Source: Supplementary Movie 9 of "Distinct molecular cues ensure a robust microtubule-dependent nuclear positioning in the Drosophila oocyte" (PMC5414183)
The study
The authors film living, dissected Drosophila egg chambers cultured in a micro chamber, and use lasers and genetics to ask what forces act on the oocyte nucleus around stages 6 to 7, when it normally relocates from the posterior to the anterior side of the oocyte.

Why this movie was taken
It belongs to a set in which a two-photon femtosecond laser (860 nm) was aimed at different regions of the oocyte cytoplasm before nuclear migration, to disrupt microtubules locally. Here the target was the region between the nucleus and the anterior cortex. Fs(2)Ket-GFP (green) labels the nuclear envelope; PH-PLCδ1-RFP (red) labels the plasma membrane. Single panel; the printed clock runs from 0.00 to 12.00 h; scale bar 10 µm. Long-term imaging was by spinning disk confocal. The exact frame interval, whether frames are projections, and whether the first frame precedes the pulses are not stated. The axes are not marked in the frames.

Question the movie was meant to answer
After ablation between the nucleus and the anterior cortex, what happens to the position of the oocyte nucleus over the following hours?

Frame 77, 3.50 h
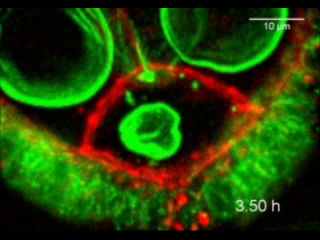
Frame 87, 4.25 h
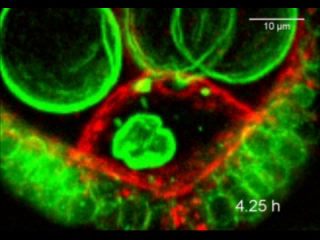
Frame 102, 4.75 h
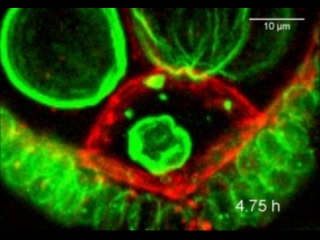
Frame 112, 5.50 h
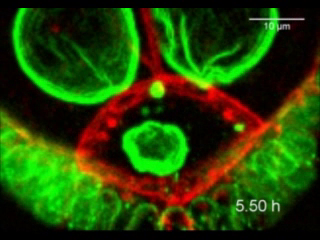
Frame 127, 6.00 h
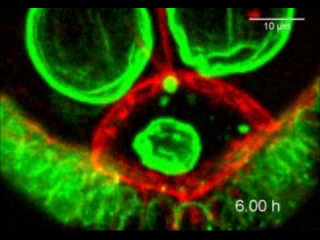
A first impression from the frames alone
Nurse-cell envelope folds converge on one point of the oocyte border, with a Ket-positive bulge in a PLCδ1-lined pocket. Seen: from about 3.5-4 h, Ket-lined folds fan out across a nurse-cell nucleus from a focus at the oocyte border. At 4.25 h a Ket-positive bulge sits inside a U-shaped PLCδ1 outline that dips into the oocyte. At 4.75 h the envelope there is W-shaped and overlaps the membrane signal, and folds still converge at 5.50 h. Established: nurse cells next to the oocyte connect to it by ring canals, and microtubules run through them. Inference: a pulling force or cytoplasmic flow focused at a ring canal may draw the nurse-cell envelope toward the oocyte. The earlier notes recorded folding but not that its focus may mark a canal. Overlapping nuclei at different depths, or folds bunched where a soft nucleus is pressed on the border, could look similar.

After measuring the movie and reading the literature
Nurse nucleus briefly pokes into a membrane ring
In one laser-treated, cultured fly egg chamber, the envelope of a helper-cell nucleus puckers at the egg cell's front border, and for about a quarter to half an hour a small bulge of it appears to lie inside a membrane-lined ring that may be a canal joining the two cells.

Nurse cells feed the oocyte through ring canals. The first reader saw a nurse-cell nucleus pucker toward one point of the oocyte border and asked whether that point is a canal. No canal marker, z-stack or force perturbation exists in these panels, so canal identity and cause cannot be settled here.

The puckering is real. Frames 77-113 are about nine time points, 15 min apart. Folds fan from the border at 4.0, 4.75 and 5.5 h. A single fixed focus is not shown. A fan detector scored above 5 at 5 of 8 sampled points in the window and 2 of 15 before it, but it also responds to smooth outlines, scored low at the bulge frame, and scored highest where I see little fan.

In red alone, the pocket is a closed oval at 3 of 9 time points, about 8 x 4.4 µm outside by eye. At 4.25 h, green continuous with the nurse envelope reaches about 2.2 µm past the anterior rim peak into the lumen; at 4.5 h the lumen is nearly empty. So the bulge is clear once and probable once. Detector peaks lie about 4 and 6 µm from the oval at 4.25 and 4.5 h, and the best fans come when no clear oval is resolved. I no longer claim that the folds mark the canal.

Ovals also occur in Movies 7, 8 and 11. Four nurse cells contact the oocyte through canals at stage 5, so a canal is the likeliest identity, by inference. Entry-like images occur in 2 of these 4 chambers. In Movie 7 a dented nurse nucleus later narrows between two red spots and meets the oocyte nucleus from about 6.75 h, but the spots may be too far apart for a canal. Movie 8's envelope stays beside its ring, and Movie 11 shows none entering. Both entry-like chambers were ablated; the two unablated movies end at 4.75 h, so damage, culture time and chance are not separated.

Superimposed depths remain the main rival, since two nuclear outlines cross at 4.25 h. Early canals carry microtubules growing into nurse cells, but pushing, pulling and flow are all untested.

Fig. 2d prints the 4.75 h image without comment; searches of text and supplements found no description. The nearest opened paper reports nurse nuclei clogging canals in actin-regulator mutants at stage 10B. What is left is one possible earlier, transient case. Z-stacks of untreated chambers with a canal marker would decide.

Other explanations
1. Projection overlap: a nurse lobe above or below a tilted ring (about 45%). For: crossing outlines at frames 87-92; clear at only 1-2 of 9 time points. Against: the tip is continuous with the envelope and lies within the lumen.

2. A soft, increasingly wrinkled nucleus pressed on the border (about 55% for the folds). For: oocyte-facing folds or dents increase by eye in all 5 other movies; fan peaks do not stay on the oval. Against: pressing alone does not predict a tip inside an oval.

3. Laser damage or long culture (about 45% as a contributor). For: both entry-like chambers were ablated; folding grows with time; Movie 7's event is late. Against: dents or folds also occur in unablated Movies 10 and 11. Counts are too small to decide.

4. The oval is a membrane fold or a gap between separated membranes (about 30%). For: much of the border later looks double-lined. Against: similar ovals in Movies 8 and 11, nearly face-on in Movie 11.

5. Microtubules pushing out of the canal. For: Movie 7's nucleus is concave opposite the oval before tapering. Untested.

These overlap and do not sum to 100.

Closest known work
Nearest: PMC12915960 (passages opened). Nurse nuclei clog ring canals in frl, ena and Cdc42 germlines, reported at stage 10B; ring-canal actin baskets form at stage 6-7. Same: nurse nucleus at a canal mouth. Left as new, if real: a possible earlier, transient case without those mutations, in one chamber, plus an uncertain second.

PMC8896832 (passages opened): cortical dynein moves microtubules and cytoplasm through ring canals, robustly at stage 9; early canals hold microtubules growing from the oocyte into nurse cells. A possible force source; no nurse-nucleus deformation in the passages read.

PMC10814754 (passages opened): review; four nurse cells contact the oocyte through ring canals at stage 5; no nurse-nucleus entry in the passages read.

PMC5414183 (source): same data, not discussed.

A study of nurse-cell nuclear wrinkling is recalled from memory and was not found in two searches; it may already cover the general folding.

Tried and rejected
Two fan-detector runs had a wrong ridge orientation and are discarded; one script crashed. The corrected detector is confounded by curved outlines, and its peaks do not follow the oval; I therefore dropped the claim that folds mark the canal. I also dropped the 3.75 h green haze as a bulge, since it joins the Ket body, and dropped Movie 8 as a repeat, since its streak stays outside the ring. Saturation was slight in the one frame tested; repeated frames only reduce the number of time points.

